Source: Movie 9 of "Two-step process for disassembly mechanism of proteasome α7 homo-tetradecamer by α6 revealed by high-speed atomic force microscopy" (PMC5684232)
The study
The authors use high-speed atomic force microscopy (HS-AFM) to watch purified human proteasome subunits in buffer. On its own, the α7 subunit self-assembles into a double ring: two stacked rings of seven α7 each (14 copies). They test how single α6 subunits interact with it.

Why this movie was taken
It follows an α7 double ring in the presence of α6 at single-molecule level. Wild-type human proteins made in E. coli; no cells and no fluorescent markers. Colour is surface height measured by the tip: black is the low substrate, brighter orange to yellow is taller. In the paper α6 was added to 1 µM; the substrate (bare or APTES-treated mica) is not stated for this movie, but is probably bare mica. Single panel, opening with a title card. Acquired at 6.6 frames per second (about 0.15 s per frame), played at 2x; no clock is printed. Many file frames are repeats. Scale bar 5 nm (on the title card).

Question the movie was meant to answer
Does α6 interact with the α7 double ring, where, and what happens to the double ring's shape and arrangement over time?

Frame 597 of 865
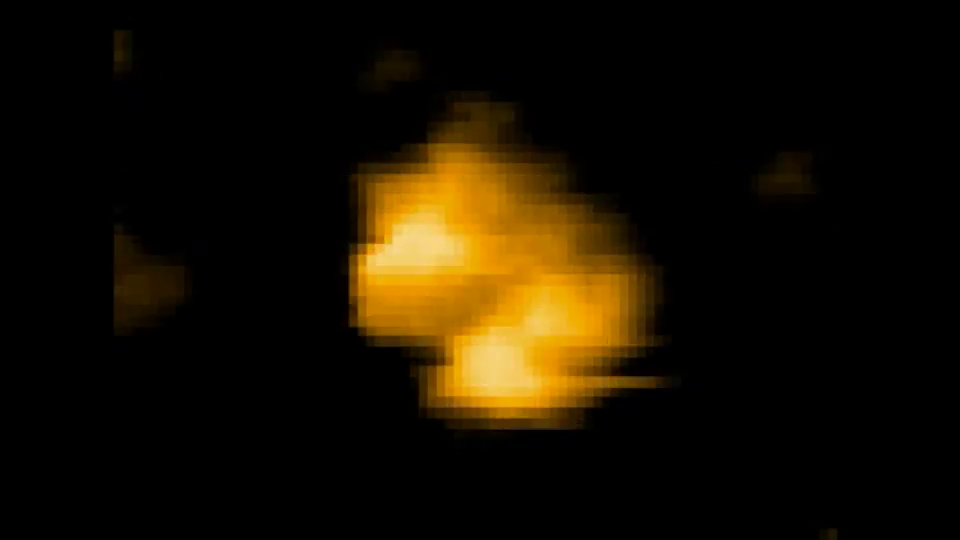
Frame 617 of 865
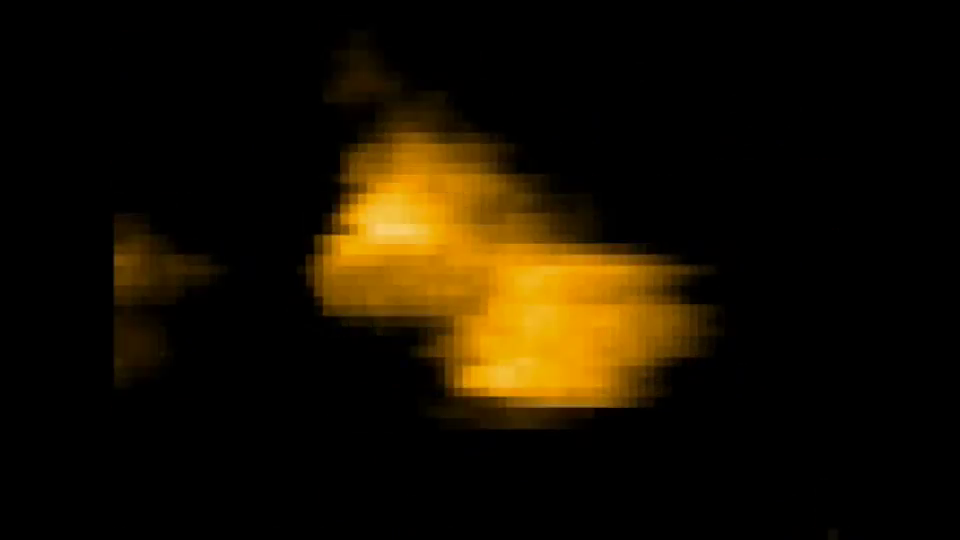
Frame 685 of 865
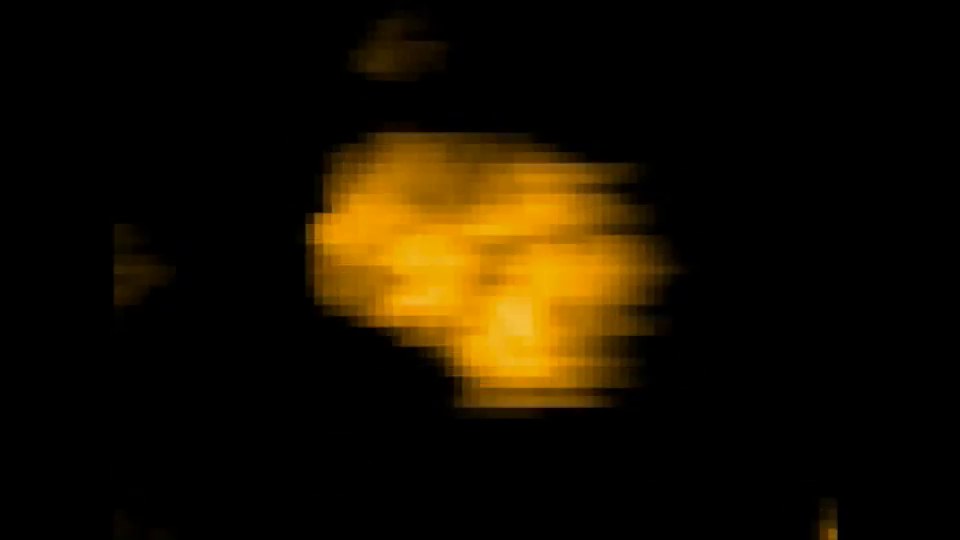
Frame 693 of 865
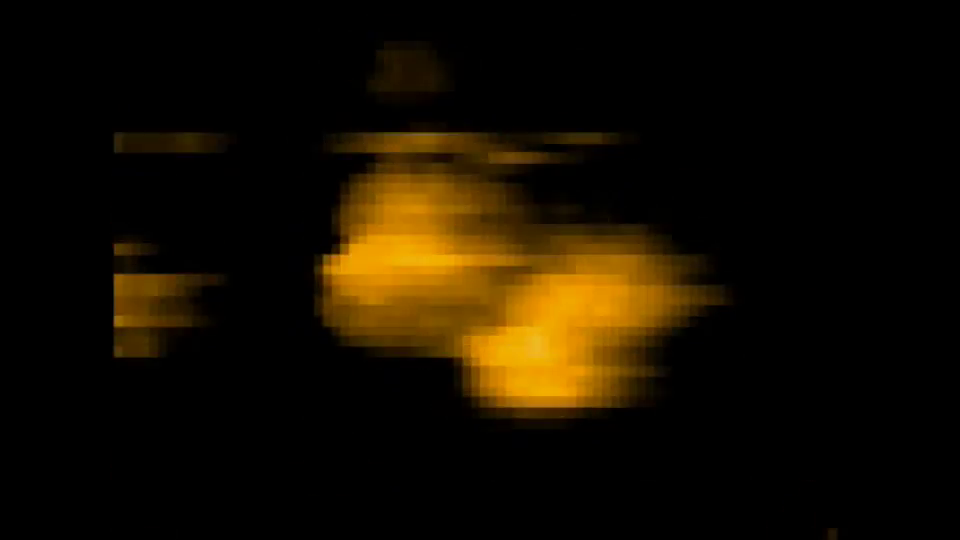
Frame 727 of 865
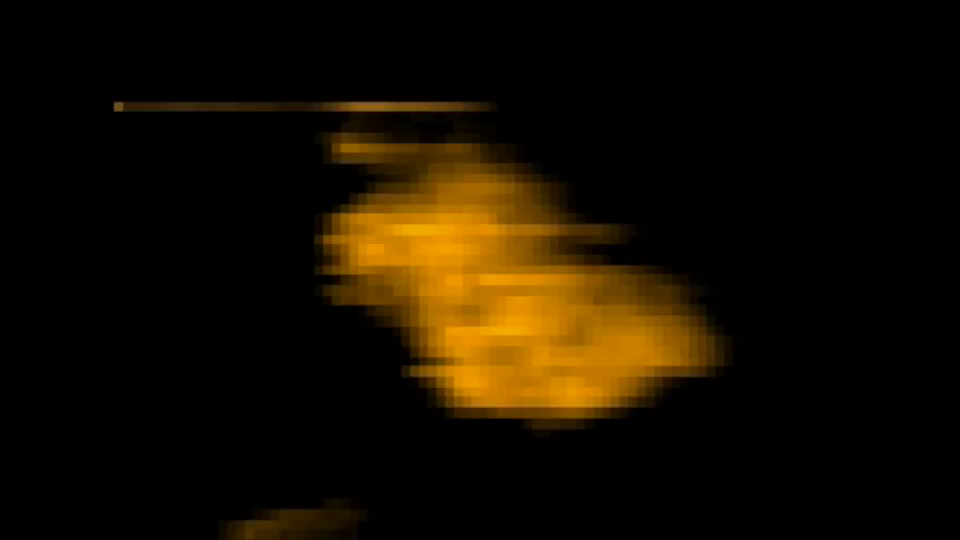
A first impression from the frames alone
The interface changes regime: a closing-and-opening joint becomes one that stays open, without complete separation. Seen: up to about frame 567 each groove closes again and protein fills the middle in about half the scans. After that the tall bridge is mostly gone, and after about 695 it is almost never tall. The lobe centres go from about 10 to nearly 12 nm apart, the longest opening lasts about 4 s (801-855), and a low neck still joins the lobes at 865. Inference: rare, fast openings do not simply add up. The balance between closed and open shifts, as if one or a few inter-ring contacts were lost for good while others still tether the rings. A metastable cracked double ring would be an intermediate between the intact 14-mer and separated single rings. The cause (bound α6, intrinsic loosening or tip work) is not resolved.

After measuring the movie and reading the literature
A cracked protein double ring stays ajar
In one recording of one particle, two stacked protein rings that had kept opening and closing move about 2.5 nm further apart over several seconds and are still ajar when the recording ends, without visibly coming apart.

What is not settled comes first. No α6 is identified in this movie, a remaining tether cannot be told from tip broadening, tip pushing cannot be excluded, and the effect is seen in one particle.

What is seen is solid. The α7 subunit makes a double ring whose halves are loosely stacked. With α6 present, this particle wobbles between closed and open until about frame 567, with lobe centres 8.5 nm apart. It then passes through 9.4 nm and reaches 11.1 nm after frame 695. A tall bridge fills the middle in 176 of 219 early scans and 9 of 81 late ones; an open groove is seen in 22 of 219 and 58 of 81. The first reader's 'half' closed early was too low. Spacing is below 9 nm in 185 of 219 early scans and in none of the 81 late ones. Between the stages it is less clean: after 617, two of 117 scans dip below 9 nm, and none of those has a bridge. A staged or ramped change fits better than drift or one step, and the shift is nearly four times what correlated noise gives.

No other movie opened shows this (0 of 4). The largest lasting shift in spacing is 2.49 nm here and 0.8 nm or less in the others. α7 alone wobbles without a trend in Movie 5, and in Movie 6 comes fully apart and closes again. Movie 7, also with α6, widens by only 0.38 nm, which counts against a general α6 effect. Each is one short recording.

The reader's inference is therefore partly supported. The shift in the open-closed balance is shown for this particle. Contacts lost 'for good' and a surviving tether are not. Neck height follows spacing on nearly one curve, and α7 alone showed an almost identical neck one scan before its rings separated. Most added spacing is along the fast-scan direction, though not in every spell. One lobe also loses display volume at matched spacing, so tilt may contribute. α6 holding the rings apart fits the paper's model and its long α6 dwell times on single rings, but is inferred.

The paper uses this movie to illustrate blocked re-assembly, plots no trace of it, and does not say that visible separation is never reached. Cryo-EM found α7 double rings gaping while held at one edge, and native MS found 14 α7 plus one α6. The cracked ring is a known kind; one particle moving into it and staying is a modest new case. Many particles with and without α6, at equal force and in both scan orientations, would decide the cause.

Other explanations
1. Low neck is tip broadening between rings already apart. FOR: neck follows spacing on nearly one curve in all epochs (R2=0.75; at matched 9.2-10.8 nm the necks are 123, 115, 112). In α7-only Movie 6 a saddle of 87/187 at 11.3 nm came one scan before complete separation; the last main frame is 85/185 at 12.1 nm. AGAINST: a simple 2 nm radius tip model with a 10-15 degree half-angle gives 0-0.3 where about 0.45-0.5 is seen, though wider or blunter tips give 0.27-0.57. Likelihood 0.45.
2. Tip pushing. FOR: added spacing is mostly along the fast-scan axis (x 6.7 to 9.5 nm, y 5.2 to 5.7 nm), and the authors blame the tip for complete dissociation. AGAINST: in 745-771 both rise (x 10.0, y 7.2) and in the last two scans y is 7.2-7.6; force is a few tens of pN; S3a shows wobble with the other orientation. About 0.3.
3. Intrinsic α7 opening without α6. FOR: 5% of α7-only particles are open in cryo-EM. AGAINST: 0 of 2 α7-only movies stay open, but both are short. About 0.2.
4. One ring tilts or loses mass. FOR: at matched spacing one lobe's display volume falls 15.1 to 13.1, the other 15.5 to 15.2. AGAINST: display values only. About 0.25 as contributor, not exclusive.
5. Drift or display artefact. AGAINST: footprint area is about constant, 251 to 246 nm2. Against that, brightness falls about 10% late (p90 about 190 to 170), which would not move centroids. Below 0.05.

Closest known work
PMC5684232 (source, opened): same movie and the claim that α6 cracks the interface and blocks re-closing. Not there: the time course, staged widening, unseparated end.
PMC8123668 (opened; nearest for structure): cryo-EM of α7 alone, 23% symmetric, 62% dislocated, 5% open by about 40 degrees while held at one edge. Same cracked double ring; static and without α6.
PMC6539845 (opened): native MS finds 14 α7 plus one α6 or α4, so an α6-bound double ring exists; no dynamics.
PMC4677347 (opened): α6 turns the 14-mer into 7:1 octamers; an α6-bound 14-mer was not detected.
Left as new: one particle seen moving into a persistent wider state with α6 present.

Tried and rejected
Linear drift through the whole movie: far worse than step or ramp. Correlated noise: rejected. One sharp loss of contact: two-step and ramp fit better than a single step. 'Never returns after 617': narrowed, since scans 631 and 685 dip below 9 nm. Pure x-axis widening: narrowed, since y also rises in some late spells. Neck as proof of a tether: not accepted, since Movie 6 has the same neck one scan before separating. Late filled scans as re-closure: spacing stays near 10 nm. The tip model is idealised and only sets bounds.

